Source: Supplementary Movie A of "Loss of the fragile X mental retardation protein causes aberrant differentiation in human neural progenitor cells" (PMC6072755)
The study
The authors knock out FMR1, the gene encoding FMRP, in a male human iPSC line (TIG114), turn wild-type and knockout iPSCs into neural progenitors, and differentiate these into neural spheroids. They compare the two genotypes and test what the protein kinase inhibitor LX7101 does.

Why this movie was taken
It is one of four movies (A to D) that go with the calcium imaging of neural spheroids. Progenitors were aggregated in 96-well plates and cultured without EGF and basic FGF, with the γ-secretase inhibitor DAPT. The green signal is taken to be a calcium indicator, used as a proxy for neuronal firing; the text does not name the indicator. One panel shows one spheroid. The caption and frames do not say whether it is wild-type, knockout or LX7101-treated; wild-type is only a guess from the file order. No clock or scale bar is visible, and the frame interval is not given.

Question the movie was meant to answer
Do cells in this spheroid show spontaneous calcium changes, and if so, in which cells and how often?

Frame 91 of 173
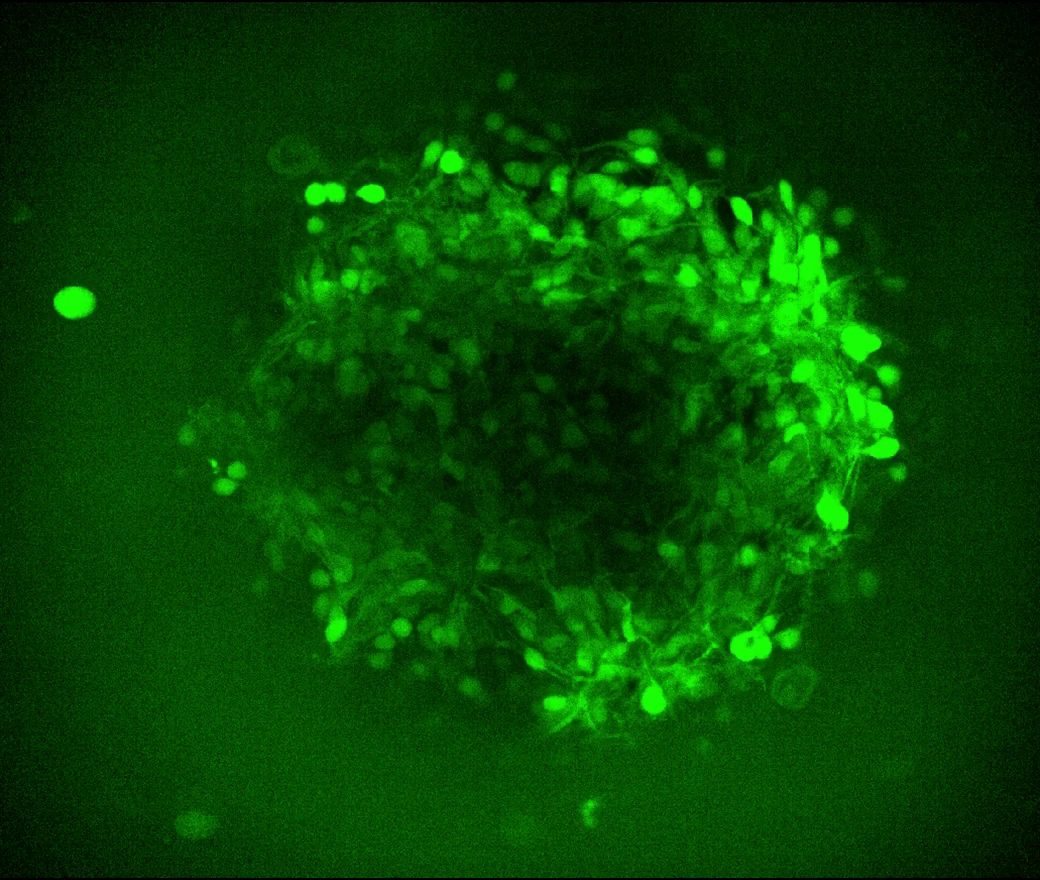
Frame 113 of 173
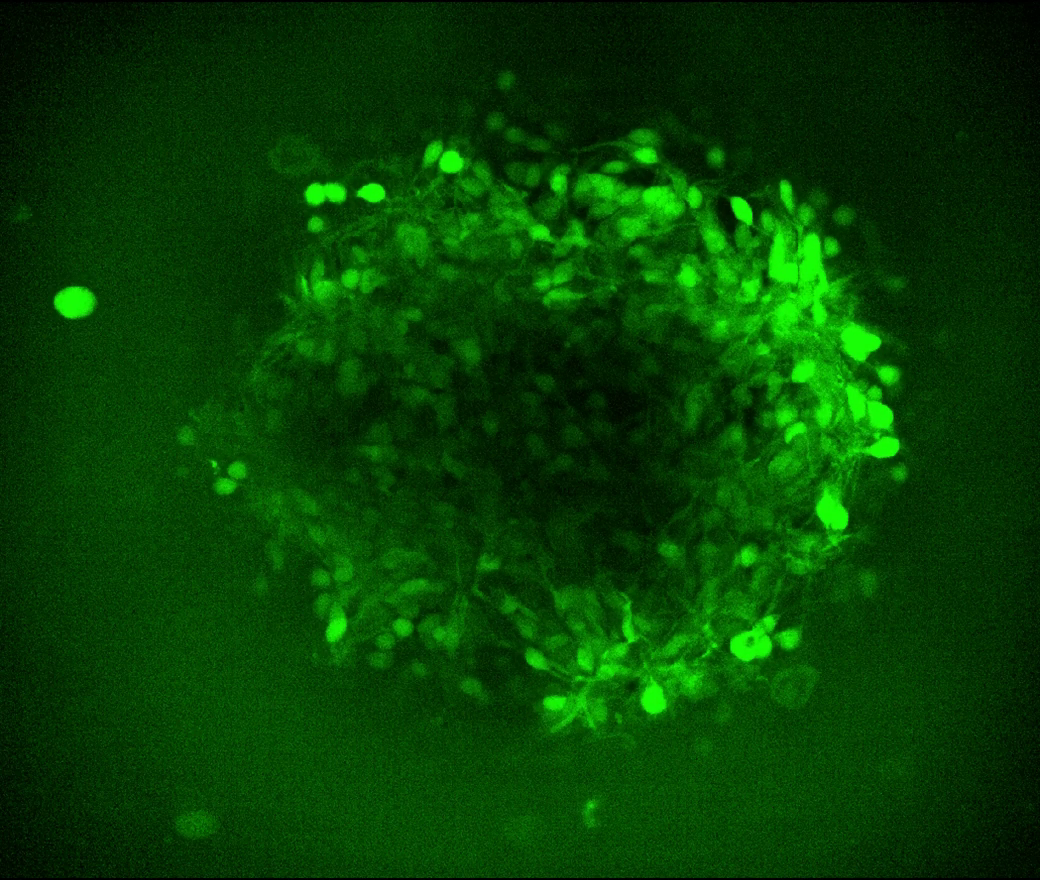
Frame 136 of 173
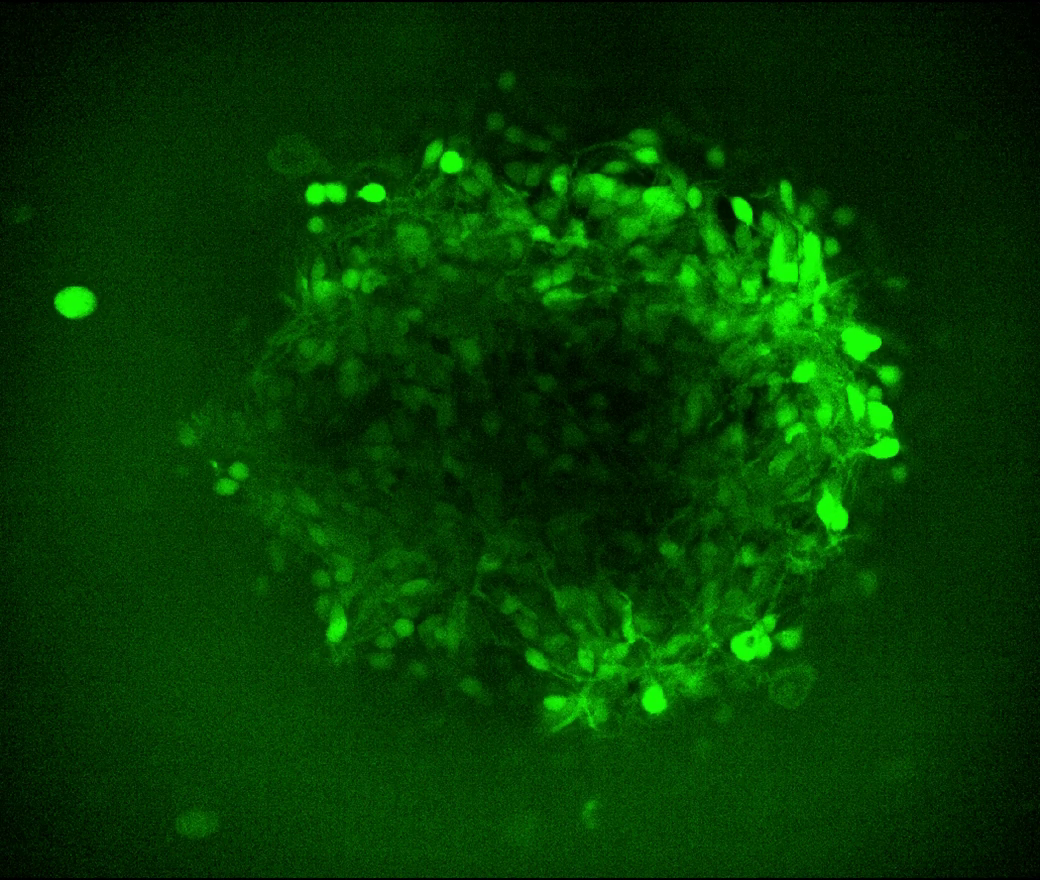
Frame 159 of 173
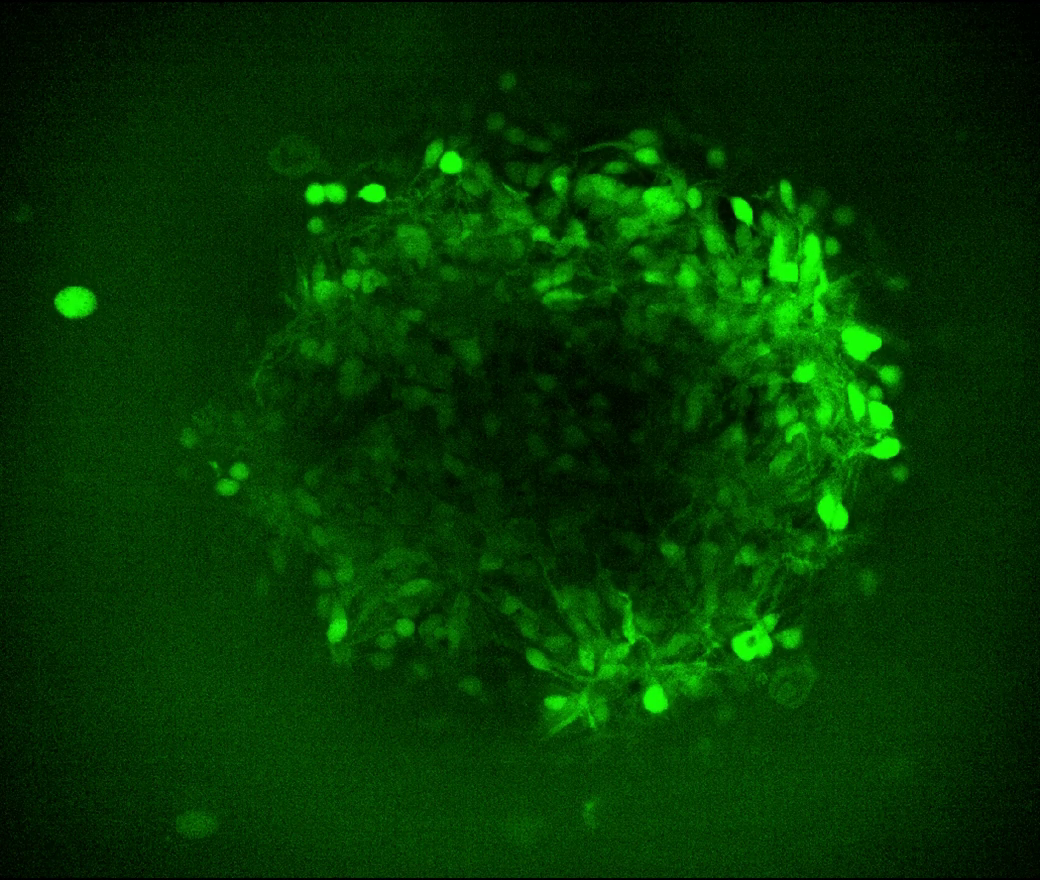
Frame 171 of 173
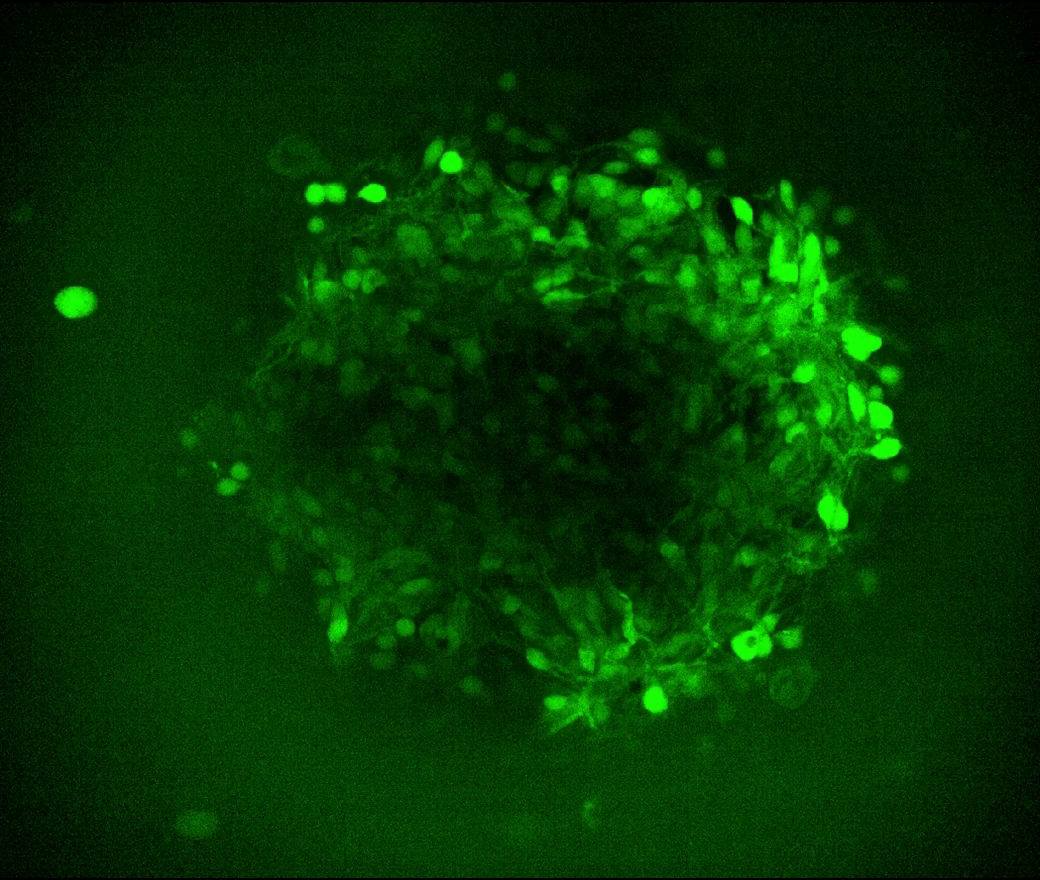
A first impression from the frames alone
A repeatedly co-active cell pair inside an otherwise asynchronous spheroid. Seen: the same two neighbours rise together twice while most surrounding cells stay unchanged. Elsewhere, touching cells fire without each other (outer-margin soma near 87 and 120; steady soma near 154), so contact alone is not enough. Inference: a gap-junction pair, recently divided sisters still joined, a shared presynaptic input, or two bulges of one cell. The notes also record separate rises near 142 and 144 in this type of rim soma. If one of them belongs to this pair, one member can fire alone, which would argue against a single cell and for conditional coupling. Two joint events are few among about a hundred active sites.

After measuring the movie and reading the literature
A "co-active cell pair" may be one neuron
Two neighbouring bright spots in a human neural spheroid light up together twice, about 34 seconds apart, and the shape of the signal fits one neuron's cell body and a swollen part of its process better than two linked cells, though the movie cannot prove it.

The test that would decide this, dye filling or a z-stack for one continuous membrane, cannot be run on the movie. What follows is a preference, not proof.

The first reader saw two neighbouring rim cells rise together twice. The joint rises are real: two of two detected events in each spot start in the same image, at frames 114 and 163. Only 120 of the 173 frames are distinct, matching the stated 120 s at 1 fps, so the events are about 34 s apart. Corrected for all neighbour pairs, the match is unlikely by chance, but with two events the margin is modest (P=0.034).

The reading as two cell bodies fits less well. Subtracting the image before each event shows a round body, a tail pointing at the second spot, an elongated second spot and a thin process curving away, in line. The rounded cell that seems to sit at the second spot does not brighten; a strip at its foot does. The gap brightens in both events, above all 84 nearby silent patches in the first and 96% of them in the second. The fade quickens from the tail to the distal process.

Other co-active sites offer a comparison. Of 14 other groups in this movie, 10 are a strip or a chain in line with a body, one is a broken trail and three are separate objects. In movie B, two of three groups are a body with its process; one is two separate pieces. In movie D both pairs are strips; movie C has none. So one-cell groups are the usual kind here, but not the only kind.

Several measurements go against me. The gap is dim. The second spot is about twice as wide as process swellings in two comparison cells. The unclipped edge of the first body fades no slower than the second spot, and the comparison cells do not show a regular gradient. A further site at (545,383) joins the pair at 163, though at the first event it is one image late and it fires separately at 143. Clipping could hide early events in the first spot. A weak rise of the first spot alone at 147 is not excluded.

I put one neuron at about 70% and two coupled cells at 18%; coupling is untested. The paper's calcium figure and the passages checked report fractions of firing cells, not pairs. That one neuron can appear as several correlated spots is known. Thresholded regions might count it twice, though the authors reviewed regions by hand.

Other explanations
Two cells joined by gap junctions or a remaining division bridge, about 18%. For: same-image onsets, B's width, dim gap. Against: the line-up and the gap signal. Untested: no blocker, dye or recording, and 1 image/s hides any delay.
Two cells with shared synaptic input, about 7%. For: a further site at (545,383) rises in the same image as the pair at 163 (z 6.3). Against: near the first event it rises one image later (116, z 13.8; z 0.3 at 114), and it fires without the pair at 143.
Chance, about 4%: two events only; corrected P=0.034, and separate co-active objects do occur.
Optical spill, drift or display artefact, about 1%: signal dips to about 7 grey levels between A and B and climbs again to about 50.

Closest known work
Nearest opened: PMC12121936 (passages read): disconnected regions of one neuron appear as highly correlated spots and are over-counted unless grouped. Same principle; differs in being mouse hippocampal axons in vivo under two-photon. Left as new: only an example in a human spheroid, with identity unproven.
PMC5845705 (passages read): gap junction blocker effects on synchronous human stem-cell-derived networks. Same: human neurons, calcium imaging. Differs: network-wide synchrony and a drug test, not one pair.
PMC5511369 (not opened, abstract opening only): lineage-related electrical coupling of mouse cortical interneurons; precedent for the sister-cell rival.
PMC6739638, PMC7581002 (not opened, abstract openings): synchronous or mixed activity in human organoid or spheroid cultures.

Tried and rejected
Correlation outside the events: no better than controls by a useful margin. Onset delay as a coupling test: impossible at 1 image/s. Solo events at 142/144: none; weak A-only z 3.2 at 147 left open. A's clipped centre decay (5.2-5.5): not used. Earlier claims withdrawn: that no unrelated site joins the pair (one does, at 163 only), that all mapped co-active groups are single strips (10 of 14), and the movie B count from 57 images (redone with 120). Movie D long-range co-activity (46 pairs against 22 expected) was not pursued; that movie has a many-site frame.

